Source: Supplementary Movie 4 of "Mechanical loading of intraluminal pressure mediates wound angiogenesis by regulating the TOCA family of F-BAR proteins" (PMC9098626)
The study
The authors injure blood vessels in living zebrafish, film what the vessels do afterwards, and test how mechanical forces from blood flow act on endothelial cells. They also use human endothelial cells in a microfluidic chip.

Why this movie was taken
It is one of two movies cited for injury of a single skin capillary. A scale was removed and the capillary was severed with a microsurgical needle in an anaesthetised adult fish. The text indicates the Tg(kdrl:EGFP) line, in which endothelial cells carry EGFP, shown here in greyscale; no drug treatment is mentioned. Single panel of confocal projections; about six distinct time points, consistent with one every 6 h. The printed clock (hr:min:sec:msec) runs from 0 to 30 h; whether zero is the injury or the first image is not stated. Yellow scale bar, probably 50 µm as in the companion movies. The individual description of this movie was not available; flow direction is not marked in the frames.

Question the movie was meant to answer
What do the cut vessel ends on either side of the injury do over time?

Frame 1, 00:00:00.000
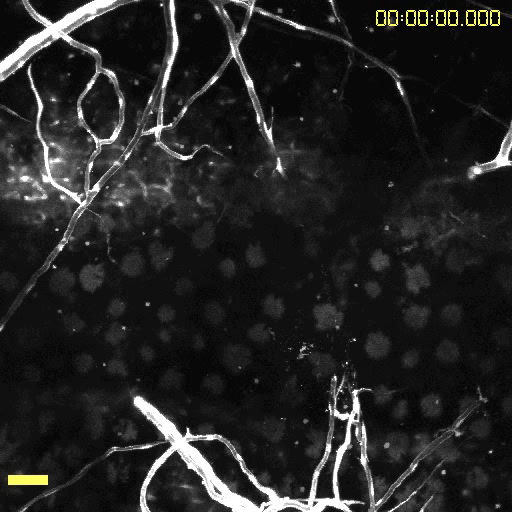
Endothelial cells form the walls of these adult skin capillaries, and kdrl-driven EGFP makes those cells visible while leaving the blood itself dark. Several vessels therefore appear as paired bright walls around a dimmer lumen. In an intact network, blood passing through the lumen drags on the endothelium (shear) and pushes outward on it (pressure). Cutting a vessel splits it into an upstream stump, still facing arterial pressure, and a downstream stump cut off from its direct supply. The experiment asks whether endothelial cells at these two kinds of end repair differently. Flow direction is not marked, so I cannot yet tell which end is which.

The network is now interrupted. Vessels on both sides stop at a broad zone almost free of endothelium, and more than one vessel has an open end. The lower group of narrow capillaries ends raggedly, with EGFP-positive fragments just beyond, probably remnants of destroyed endothelial cells. The thick vessel beside them ends bluntly, as does one across the gap. Fine spikes at a few tips could be early filopodia or torn wall; a single frame cannot separate these. Some apparent ends may simply leave the imaged depth. The dim rounded bodies in the gap are probably non-endothelial skin cells.

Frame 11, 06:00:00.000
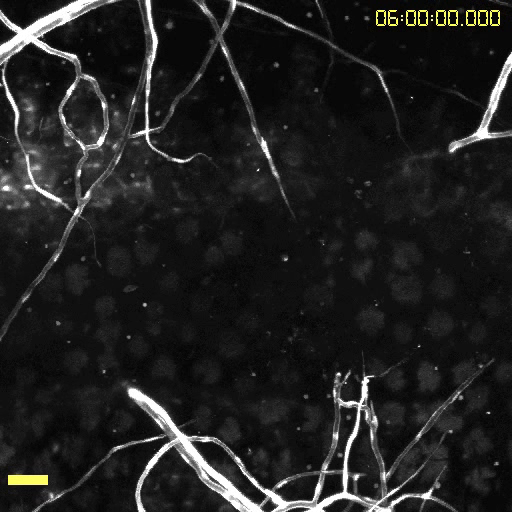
Endothelial cells at some severed ends have started to repair, but not at all of them. The narrow vessel hanging into the gap from the upper network now runs far past its former ragged tip as a smooth, tapering tube. Measured from where it crosses its neighbour, it gained about 75-110 µm (if the bar is 50 µm), depending on whether the wall fragment just beyond the tube at 0 h counts as part of it. Some of that could be collapsed vessel refilling or returning to the imaged depth. Such elongation probably involves endothelial cells migrating forward behind an actin-rich leading cell.

The opposite side responds too. The slanting vessel at its far edge has lost its torn fringe and extended roughly 35 µm toward the edge of the field. The ragged narrow capillaries beside it have not advanced as tubes, but the short process already on one of them is now long and slender. That favours living protrusion over torn wall for at least this spike. The endothelial fragments beyond them have gone, probably cleared by phagocytes.

The two thick stumps remain blunt and nearly stationary. A blurred band continues past the one on the upper side, so that vessel may dip deeper rather than end there. The uneven response could reflect different pressure or flow at each end, but without flow direction I cannot assign upstream or downstream.

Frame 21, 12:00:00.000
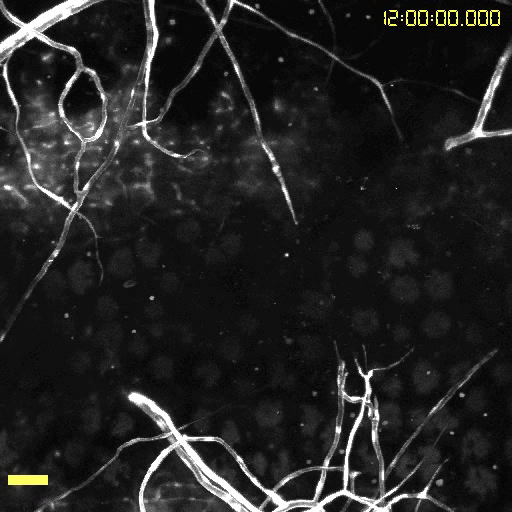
Endothelial repair continues, but the fastest-growing vessels have slowed. Measured from where it crosses its neighbour, the tube hanging into the gap gains only about 15 µm (bar assumed 50 µm), which makes refilling or return to focus a likelier part of its earlier jump. The slanting vessel at the far edge of the opposite side also gains only about 10 µm. On the hanging tube a bright swelling now lies nearer the tip, and the tip itself is brighter. Endothelial cells behind the front may be moving forward to supply the tube, although a weaker bright stretch remains near the old position, so a different cell could be bulging.

Across the gap, the narrow capillaries become more active: one tip now bears several processes, of which the longest is brighter but somewhat shorter, while a neighbouring tube advances slightly behind a fine spike. This branching suggests endothelial cells probing for direction or partners. A thin process beside the large stump also reaches farther into the gap. In the upper network, the slender sprout next to two crossing vessels lengthens by about 30 µm and thickens, but the hooked sprout's fine tail looks shorter, so not all extensions persist.

Both thick stumps remain blunt. Pressure-related stretch could hold them back, or they may simply leave the imaged depth; flow direction is still unknown. No ends have joined across the wound.

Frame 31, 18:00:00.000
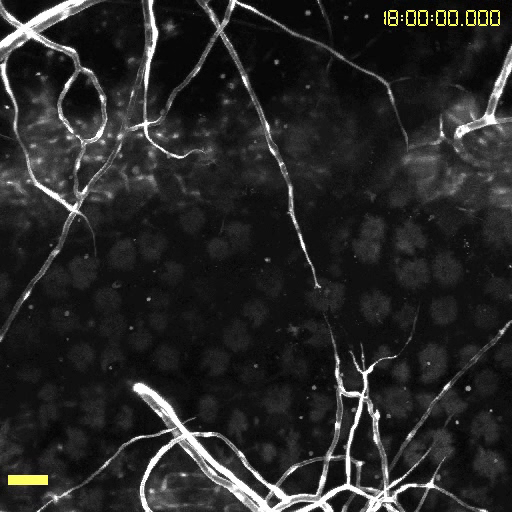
Endothelial cells from both sides of the wound are now growing toward each other. The tube hanging from the upper network gains about 85-90 µm measured from the crossing (bar assumed 50 µm), so its earlier slowing was temporary. It narrows to a small forked tip, which fits a leading cell probing ahead. Facing it, the end of a narrow capillary has become a tapering sprout, its tip some 35 µm farther out, leaving roughly 30 µm with no visible endothelium between them. Shared guidance cues, such as local VEGF, could align them; contact is not yet visible. The slanting vessel at the far edge of the lower group has also resumed growth and now leaves the field, so its fate cannot be followed.

On the neighbouring capillary, one process lengthens from about 65 to 120 µm and bends into the wound, while its shorter companions gain little. The process beside the large stump has mostly retracted, and the sprout next to the crossing vessels has lost about 40 µm, so exploration is selective.

The blurred band between the upper thick stump and a nearby slender sprout is now sharper, with a side branch. Because the band was there from the start, it more likely shows a deeper vessel than a new connection. The large stump opposite remains blunt.

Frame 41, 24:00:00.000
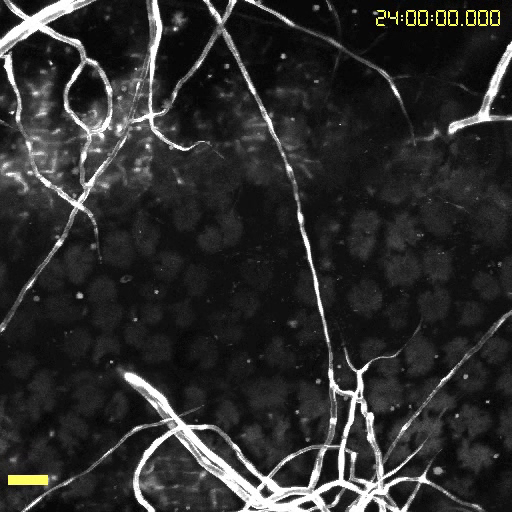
Endothelial cells have now bridged the wound. The tube hanging from the upper network and the sprout facing it form one continuous EGFP-positive vessel, closing the gap of roughly 30 µm within six hours. An unbroken strand replaces the fine tips, though its newer, lower part is still the narrowest and shows no clear double wall along most of its length. The vessel also runs straighter, perhaps because joining put it under tension. In zebrafish embryos, such anastomosis begins with contact between tip-cell filopodia and a new ring of junctions around a luminal pocket, which then connects to the vessel lumen (PMC8380458). That probably happened here, but between frames. EGFP cannot show whether the lumen is open or carries blood.

The neighbouring capillary, which has not crossed, is being remodelled. Its long bent process is about 10 µm shorter at its faint tip but fuller along its middle, and one short companion has gone while the other persists and lengthens slightly. Endothelial cells may be consolidating selected processes, though the signal guiding that choice is not visible.

Elsewhere, the sprout near the crossing vessels has thickened behind its tip, the hooked upper sprout has a longer, faint tail, and the process beside the large stump has regrown. Both thick stumps remain blunt. Only one join across the wound is visible in this field; the slanting vessel that grew out of view cannot be judged.

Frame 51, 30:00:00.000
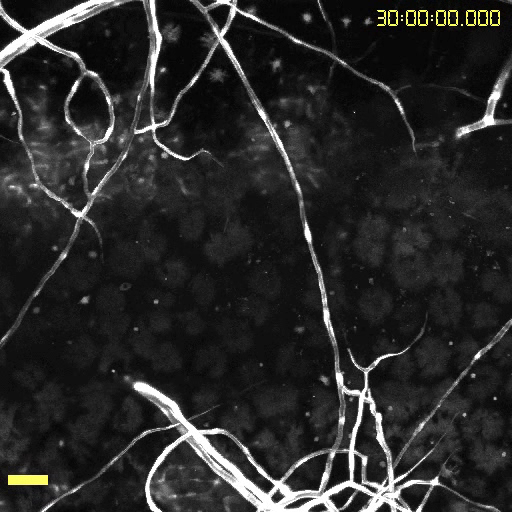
Endothelial cells in the new bridge are now maturing it rather than extending it. The crossing vessel remains continuous, and its newer, lower half has widened most, from about 4 to 5.5 µm, while the upper half changes little on average. Along much of that lower half, a solid strand has become two walls around a dimmer core. That fits a lumen opening or inflating along the joined tube, possibly as blood pressure is transmitted through it; other capillaries in the field did not widen in the same way, so focus or brightness is an unlikely cause. With EGFP only in the endothelium, perfusion is still unproven.

Other extensions differ in their fate. The sprout near the crossing vessels has thinned and shortened by about 10 µm. On the neighbouring capillary that has not crossed, the bent process is slightly longer again and clearly thicker along its inner part, so consolidation there continues. A slender sprout near the upper thick stump has also thickened, and the process beside the large stump reaches a little farther. Joining at one site has therefore not stopped growth elsewhere.

Both thick stumps remain blunt after 30 h. At the repaired site, two facing ends grew and joined, but flow direction remains unknown, so these frames cannot say which end was upstream.

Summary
Endothelial cells repair cut skin capillaries by turning some open ends into sprouts, which lengthen and join. Migration probably drives this, but EGFP shows the cells, not their motors. At 0 h, several vessels ended around a nearly endothelium-free gap. By 6 h, the tube from the upper network had lengthened by about 75-110 µm (bar assumed 50 µm), partly perhaps through refilling or return to the imaged depth. Growth slowed by 12 h, then gained about 85-90 µm by 18 h. The facing narrow capillary responded later and was a tapering sprout by 18 h, leaving roughly 30 µm open. The ends had joined by 24 h. By 30 h the newer, lower half of the bridge had widened from about 4 to 5.5 µm and showed two walls around a dimmer core, consistent with lumen opening, though blood flow is unproven. A second vessel, at the far edge of the lower network, also lengthened early, paused and grew out of view by 18 h. Other fine processes grew, shrank and regrew. Thick stumps stayed blunt, but at least one may dip below the imaged depth rather than end there.

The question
This movie partly answers the question. At the repaired site, both facing ends elongated: the upper tube led from 6 h, the lower capillary formed a clear sprout by 18 h, and they were continuous at 24 h and 30 h. Other ends behaved differently. The thick stumps stayed blunt throughout, while a neighbouring capillary kept branching without crossing. The movie therefore shows bidirectional growth and joining at one site. It cannot assign these ends as upstream or downstream, establish that they were the original partners, or test whether pressure or shear restrained the blunt stumps. In the companion Supplementary Movie 3, the authors identify the end elongating from the upper side as downstream; the leading upper end here may be the same, but that is an analogy. Contact itself fell between 18 h and 24 h.

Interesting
First, the facing ends contributed unequally. By 18 h the upper end had grown about 180 µm and the lower about 60 µm. That could reflect different mechanical load, damage or guidance. It is not simply a property of the upper side, since another lower vessel also grew early. I am confident of the asymmetry, not its cause. Imaging tracers or blood cells before and after cutting, then altering local flow, would test this.

Second, the neighbouring capillary kept its branched processes after the bridge formed, and its long one thickened from 18 h to 30 h while its length changed little. Local guidance may outlast the first connection. I am fairly sure of persistence, but weakly of this explanation. Longer imaging with a VEGF-signalling reporter, or VEGF receptor inhibition after joining, could test it.

Third, bright swellings lie along the new bridge at 24 h and 30 h. They could be endothelial cell bodies around nuclei, suggesting cells are distributed along the tube, or local folds in its wall. My confidence is low. A nuclear endothelial reporter with junction labelling and imaging every few minutes would distinguish these and separate migration from division.

